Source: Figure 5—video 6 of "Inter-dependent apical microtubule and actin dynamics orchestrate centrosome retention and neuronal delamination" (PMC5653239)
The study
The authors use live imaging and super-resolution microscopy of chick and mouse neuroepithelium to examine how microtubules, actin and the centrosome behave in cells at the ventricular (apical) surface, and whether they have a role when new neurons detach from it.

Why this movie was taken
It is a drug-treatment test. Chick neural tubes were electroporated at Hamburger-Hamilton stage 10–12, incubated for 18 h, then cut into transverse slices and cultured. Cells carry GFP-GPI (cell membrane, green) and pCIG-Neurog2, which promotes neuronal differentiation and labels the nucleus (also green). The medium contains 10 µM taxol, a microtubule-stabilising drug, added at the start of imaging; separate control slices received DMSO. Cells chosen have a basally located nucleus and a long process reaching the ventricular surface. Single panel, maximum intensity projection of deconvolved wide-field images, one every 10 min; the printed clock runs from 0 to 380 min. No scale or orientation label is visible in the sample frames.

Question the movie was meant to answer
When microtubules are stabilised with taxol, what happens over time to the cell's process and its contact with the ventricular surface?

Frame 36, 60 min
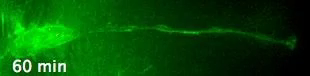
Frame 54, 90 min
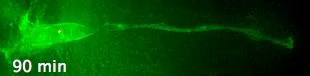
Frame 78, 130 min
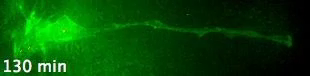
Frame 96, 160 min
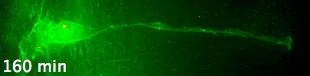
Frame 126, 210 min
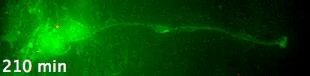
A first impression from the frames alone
Swellings form behind the endfoot at least twice, each when the shaft next to the foot is thin; the first travels basally. Seen: a double-edged swelling appears behind the foot at about 70-90 min and shifts basally until about 150 min, while foot and midway bulge stay nearly still. The shaft beside the foot is slim at 100-120 min. At 190-210 min the shaft is again very thin, and a new swelling sits just basal to it, visible to 220 min. The shaft partly re-widens after each episode. Known: actomyosin normally constricts the process just below its tip before abscission. Inference: these could be repeated, failed constrictions that squeeze cytoplasm or membrane basally and then relax, so taxol might block completion rather than initiation. Alternatives are organelle or membrane transport, or a membrane wave unrelated to abscission. Identity between frames is uncertain at 10 min spacing.

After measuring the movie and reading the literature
A slow bulge crawls back from nerve-cell foot
In one taxol-treated newborn neuron a bulge about 3 µm wide appears just behind the cell's foot and creeps about 9 µm toward the cell body in an hour and a half, a fainter second bulge later forms near where it began and stays put, and what causes either is untested.

What cannot be tested comes first: this cell carries no actin, myosin or volume label, so the cause of the swellings is open, and everything below rests on 1 cell with 2 swellings.

A newborn neuron leaves the ventricular surface by narrowing just behind its foot and cutting the tip off. This taxol-treated cell stays attached for most of the movie. The first swelling is real. Measured from the foot edge it is 8-10 px wide against a shaft of about 4 px, starts at 32-35 px at 60-70 min and reaches 59-62 px at 150-160 min: about 3 µm wide, about 9 µm of travel, about 0.1 µm/min. The foot hardly moves meanwhile. Its outline splits at 130-140 min, but keeping every strong peak gives the same slope. A signal centroid moves less and unevenly, so contents need not all travel.

The second swelling is weaker. It appears at 36 px at 200 min while the first is still at 67 px, is inside the noise ceiling at two time points, and stays put to 260 min. Thus 1 of 2 swellings travels and 1 of 2 thin phases re-widens.

Whether thinning drives swelling is unresolved. One window beside the foot gives the predicted negative correlation (rho -0.49, p 0.04); longer periods and normalised data mostly give the opposite sign. The first swelling also precedes the sustained thinning. The neck lies about 4-8 µm back, while Fig 6C marks a constriction about 2 µm behind the tip that is still there 90 min later.

I lean to slow redistribution along a shortening process, but less than before: the other bulges on this shaft do not drift steadily. Squeezing by round neighbours gains weight, because Fig 5 figure supplement 2 shows arrested cells piling up beneath the lumen and mouse cortex work reports rounding cells pressing processes within 10 µm of the surface. No round neighbour is resolved here, where unlabelled cells would not show.

Of 5 other movies, 0 clearly repeat the sequence, and two could not be traced. No claim is made about taxol cells in general.

The source paper already reports that 16 of 34 taxol cells constrict yet remain attached, so the wider reading, that taxol spares initiation and blocks completion, is partly printed. What remains is a single slow travelling swelling not described in the passages and figures read. Published actin waves are about 20 times faster and run the other way. Faster imaging with myosin, actin and a volume marker in many taxol and control cells would decide.

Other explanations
1. External squeezing by rounded neighbours, about 27% (raised). For: Fig 5 figure supplement 2 shows arrested round cells lying just beneath the lumen in taxol slices, several together in panel A by 4-6 h; PMC5931692 reports that rounding M-phase cells laterally push neighbouring processes within 10 µm of the surface, which spans the neck at 4-8 µm; the shaft is steeper at the swelling than beside the foot at 70-110 min. Against: brightened frames show only haze, no outlined round body next to this process; unlabelled cells would be invisible, so this does not exclude it.
2. Repeated failed constrictions pushing material basally (first reader), about 15%. For: thin neck and swelling overlap twice; rho -0.49 in the window nearest the foot and the negative 30 min lag; 16/34 taxol cells in the paper constrict yet stay attached. Against: the sign changes with window length and normalisation; the swelling comes first; the neck lies further basal than the site about 2 µm behind the tip in Fig 6C, where constriction is marked at both 4 h 30 and 6 h, not relaxed; 1 of 2 swellings travels and 1 of 2 necks re-widens.
3. Organelle or cargo transport, or actin wave, about 10%. Against an ordinary actin wave: 2-3 µm/min, soma to tip, non-processive in taxol; here about 20 times slower and opposite.
4. Focus, projection or tracing artefact, about 5%. Unlikely for the first swelling, a concern for the second.
None of these, about 3%.

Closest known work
Nearest: PMC5653239 (source, opened): same cell and drug, constriction without abscission in taxol. Left as new: one membrane swelling behind the foot that travels basally, and a second that forms there later, in 1 cell.
PMC5931692 (opened, passages): mouse cortex; rounding M-phase cells press neighbouring processes within 10 µm of the surface, and processes extend protrusions in the last 5 µm. Explains thinning by neighbours; no travelling swelling in the passages read.
PMC4805541 (opened, passages): actin waves widen neurites; faster, anterograde, cultured neurons, disturbed by taxol.
PMC7252506 (opened, passages): chick neural tube, an Arl13b particle transits toward the cell body; same direction, but a particle, no swelling in the passages read.
PMC8995095 (opened, passages): chick end-feet, 10 µM taxol leaves lateral filopodia unchanged.
PMC11706780 (abstract only): membrane mechanics and axon pearling. PMC9406316 (abstract only): mechanical surroundings alter axon diameter.

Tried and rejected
Repeated or spliced frames and foot drift do not explain the motion. Off-axis null: first swelling passes, second is marginal at onset. Refit with the split points kept: same slope. Neck against swelling in 4 windows, 2 periods, 7 lags: no consistent sign. Claim that other bulges drift basally too: withdrawn. Search for a dim round neighbour: haze only, inconclusive. Kymographs of Fig 6 video 2 and Fig 5 video 1: unusable.

